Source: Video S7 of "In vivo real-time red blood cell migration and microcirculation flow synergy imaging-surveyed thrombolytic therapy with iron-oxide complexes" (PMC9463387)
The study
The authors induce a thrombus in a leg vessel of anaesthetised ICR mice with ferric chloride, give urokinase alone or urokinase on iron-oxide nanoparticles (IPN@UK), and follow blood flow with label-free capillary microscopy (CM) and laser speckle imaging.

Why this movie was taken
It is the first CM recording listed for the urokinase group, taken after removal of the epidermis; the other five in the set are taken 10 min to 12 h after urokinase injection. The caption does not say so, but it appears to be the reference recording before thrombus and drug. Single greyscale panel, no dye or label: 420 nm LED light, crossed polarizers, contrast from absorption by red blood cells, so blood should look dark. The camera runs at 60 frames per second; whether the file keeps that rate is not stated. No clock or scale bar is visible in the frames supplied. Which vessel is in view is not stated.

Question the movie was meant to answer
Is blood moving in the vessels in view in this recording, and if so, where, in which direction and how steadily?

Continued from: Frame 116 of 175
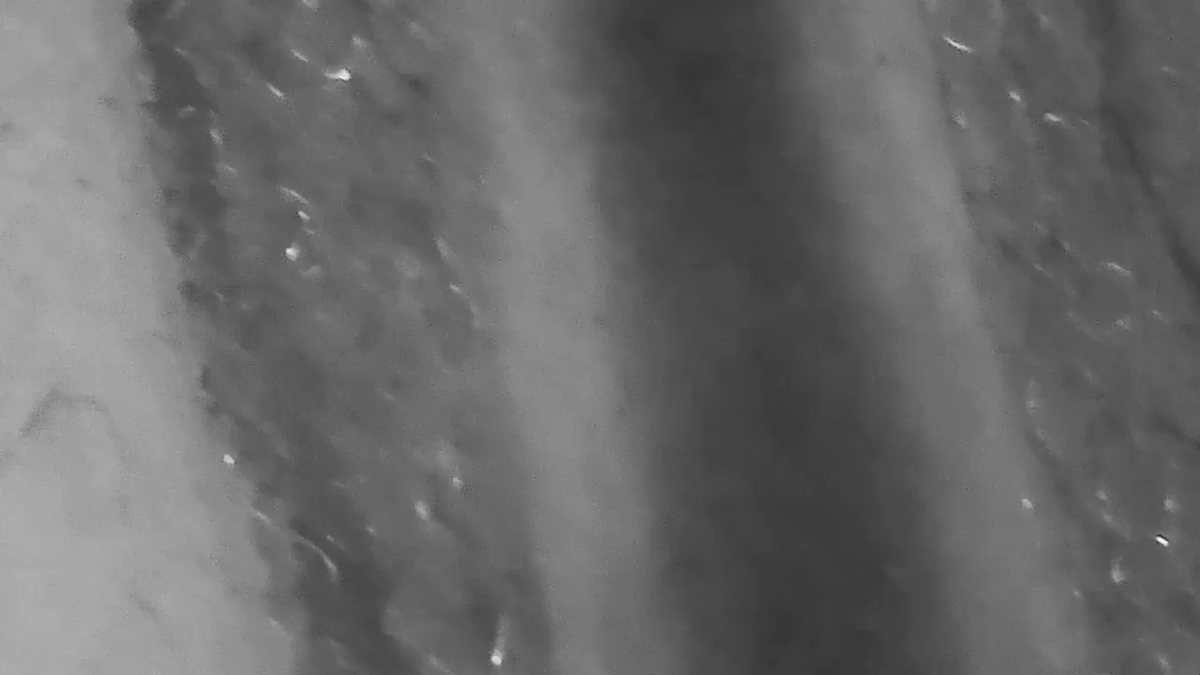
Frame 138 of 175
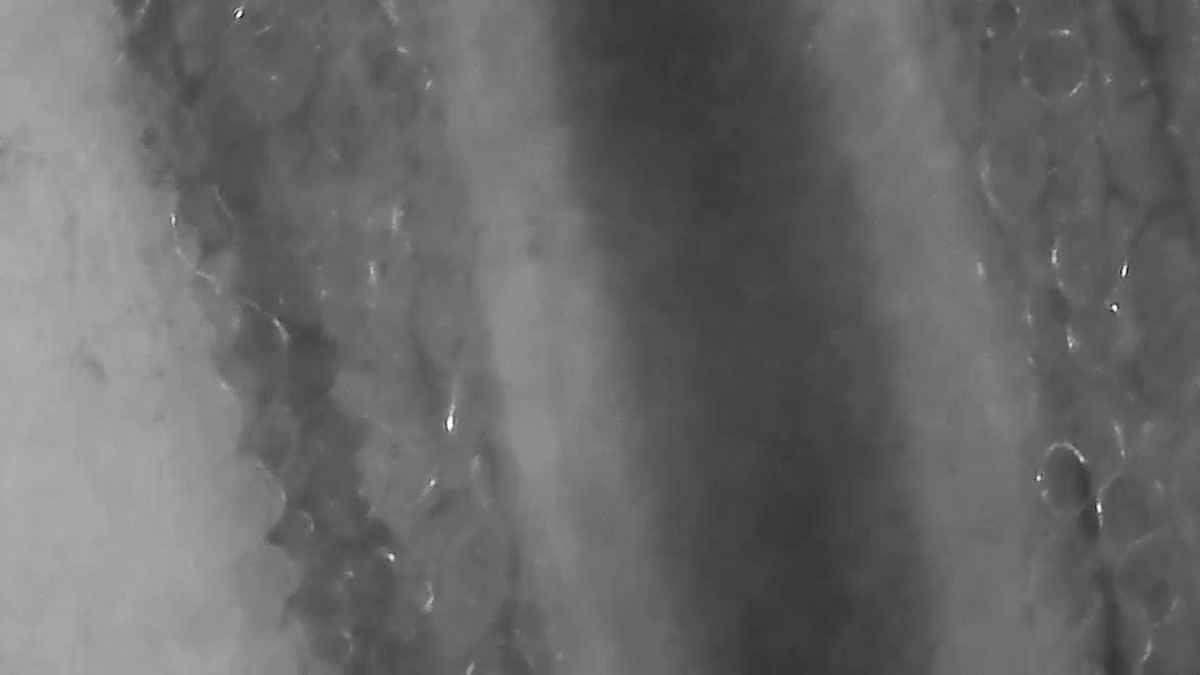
The tissue keeps sliding along the large vessel's axis but decelerates to near rest, with the vessel still holding a continuous column of red cells. The adipocytes on both sides travel almost equal distances: a surge, a lull, a second surge, then little movement. Over about 0.37 s at 60 frames per second, this stepwise one-way travel again suggests handling or slippage, not a cardiac or breathing cycle. The column's width shows no change beyond what its soft edges allow.

Faint marks in the pale tissue, probably small vessels, now travel the full distance with the adipocytes, so my earlier claim of shear there should be dropped.

As the slide slows, many adipocyte rims sharpen. A newly exposed vessel shows as a dark, continuous line past a rounded fat cell, and a branching microvessel becomes clearer nearby. Red cells therefore fill this fat's microvessels too, but no gap or cluster moves along any vessel independently of its wall. Flow and direction remain unresolved.

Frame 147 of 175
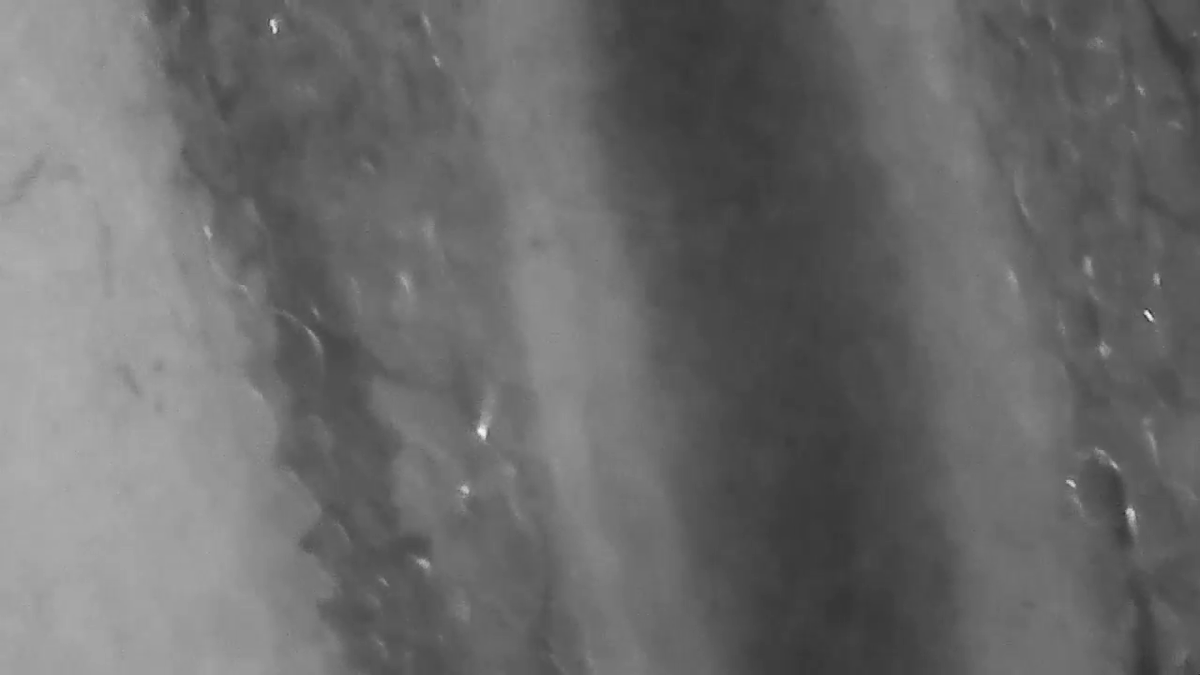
The tissue's slide along the vessel's axis has essentially stopped, and the whole bed now shifts sideways, toward the strip with the dark vessel beside its rounded fat cell. Adipocytes on both sides recoil briefly, then advance in steps by nearly equal distances. Both edges of the large red-cell column travel about as far, so the lumen neither widens nor narrows. A stepwise, uniform shift in about 0.15 s, at 60 frames per second, again suggests handling or shaking rather than a pressure pulse.

Partway through, fine dark lines, probably microvessels, emerge in the pale tissue while several adipocyte rims soften. A thin oblique line also appears across the opposite fat strip and persists. Focus moving to another depth explains these together better than red cells suddenly filling vessels.

A small speck beside the large vessel barely moves, supporting my view that such specks lie on the optics or surface. No red-cell pattern advances relative to a wall; flow and direction remain unresolved.

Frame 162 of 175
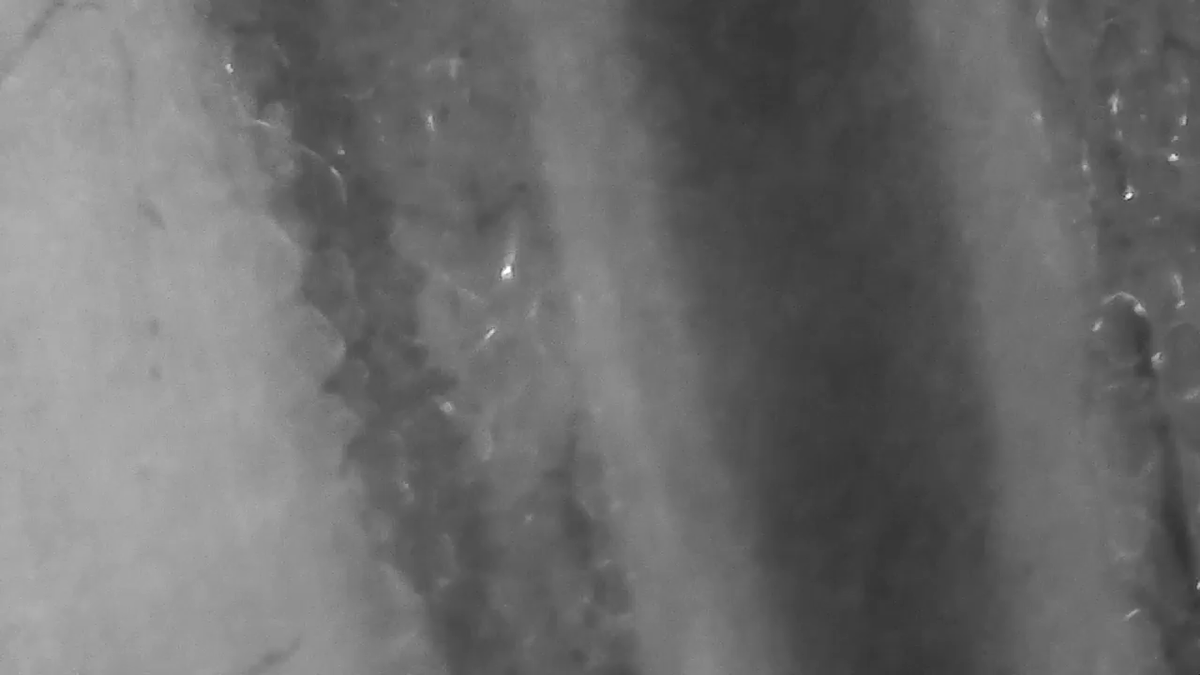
The tissue starts sliding along the large vessel's axis again, and the vessel stays filled with red cells. The adipocytes recoil slightly, hold for a few frames, then travel steadily until the end, jolting sideways as they go. Matching cells on both sides cover nearly the same distance. Beside the same fat cells, the red-cell column widens by nearly a tenth at every level in view, both walls moving outward with no broadening of the edges. That is a modest gain in filling, far smaller than the early swing, and it comes with the movement, so a change of pressure on the limb could explain both.

The slide exposes more of the dark vessel past the rounded fat cell, continuous and without a visible plug. The oblique line across the opposite fat strip rides with its neighbours, which supports a real microvessel. In the pale tissue, a thin dark mark keeps pace with the fat while paired specks lag, consistent with specks on the optics or surface.

As focus returns, rounded adipocytes stand out along a scalloped dark band, perhaps a deeper blood-filled vessel partly covered by fat. Nothing advances along any vessel relative to its wall, so through-flow remains unresolved.

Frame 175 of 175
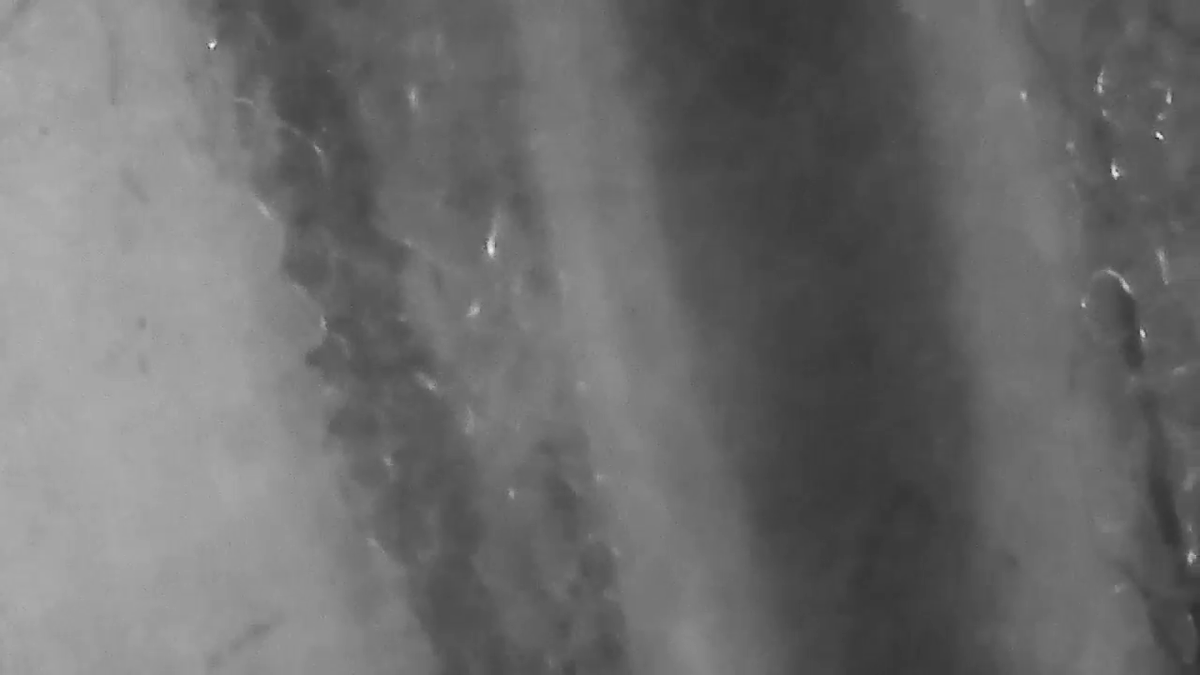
The large vessel stays filled with red cells to the end of the recording, while the tissue holds, recoils slightly, then surges along the vessel's axis and slows. Adipocytes on both sides travel nearly equal distances and jolt sideways together at the end. The blood column follows and keeps its slightly widened calibre to within a few percent, so handling or slippage still explains this movement better than a pressure pulse.

More of the dark vessel past the rounded fat cell comes into view, filled without a visible plug and apparently joined by a thin branch. As focus returns, the scalloped band resolves into dark rounded lobes, so it may be translucent adipocytes over something dark rather than a blood-filled vessel, as I suggested. The paired specks share much of the sideways jolt but little of the axial slide, which fits an overlying surface better than the optics.

This movie therefore shows filled vessels without visible occlusion, and one early swing in which the large column drained and refilled, which implies that blood was displaced. The swing has not returned at that size, so it was not a regular pulse. No red-cell pattern advances relative to a wall, so steady through-flow and its direction are not established, and stasis is not shown either.

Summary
Red cells carry oxygen through the large vessel and the microvessels among the neighbouring adipocytes; their haemoglobin makes blood-filled lumens look dark. Times assume 60 frames per second, giving about 2.9 s in all. From 0 to 0.4 s the large red-cell column drew in from both sides in two steps, losing over a third of its width at one end. By about 0.75 s it had refilled beyond its starting calibre, doubling at that end. Partial emptying and refilling is the best explanation, because the column's edges stayed equally soft and the fat kept its spacing to about 1%, which defocus or tilt would not give. From about 0.75 s to the end, adipocytes, microvessels and large vessel slid together along the vessel's axis in stops and starts, with sideways jolts, so handling or slippage is likelier than a pulse, breathing or smooth-muscle response. The column's calibre then stayed within about 5% of its mean beside the same fat cells, apart from a late gain of nearly a tenth, frames 147 to 162, that lifted it from the low to the high end of that range. Microvessels faded and returned as adipocyte rims blurred and sharpened, through motion and focus. Newly exposed stretches were blood-filled too, without a visible plug.

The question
The movie gives a partial answer. Blood was probably displaced in the large vessel over frames 1 to 47, because its column narrowed and refilled quickly and reversibly beside the same fat cells. All levels in view refilled within about three frames of one another, so this does not give a direction. Steady through-flow is not shown. No red-cell gap or cluster advances relative to a wall; over frames 1 to 50 the dark pattern along the microvessels beside the large fat cells kept its place, and the mottling in the large column cannot be followed independently of compression. Frames 1, 55, 84, 138 and 175 show a continuous column, which rules out an obvious plug or empty stretch in view. Soft focus, compression and tissue motion could hide fast flow, so the movie does not show stasis either.

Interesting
First, the large column drained and overfilled once (frames 1 to 47), then never repeated it at that size in the remaining 2.1 s. Mice under ketamine/xylazine typically breathe about 135 times a minute (PMC10911610), so a breathing rhythm should have recurred, although this study's anaesthetic was not checked. A compliant vein squeezed and released by handling is a better guess; my confidence is moderate for refilling, low for the cause. A stabilised recording with ECG, respiration and contact force would test it.

Second, a pale zone separates the column from fat on both sides (frames 1 to 175), and the column expands into it. It could be vessel wall, connective sheath or cell-poor plasma. The zone is clear, its identity uncertain; the pre-treatment recording of the IPN@UK group (Video S13) has a similar one. Fluorescent dextran in plasma plus an endothelial label would locate the lumen's edge.

Third, the dark vessel past the rounded fat cell looks uneven, thick beside that cell, thinner just beyond, then thick again (frame 175). An adipocyte may compress or overlie it, or red-cell packing or wall tone may vary. My confidence is low to moderate, because focus could contribute. Depth imaging with plasma dye, before and after a vasodilator, would distinguish these.

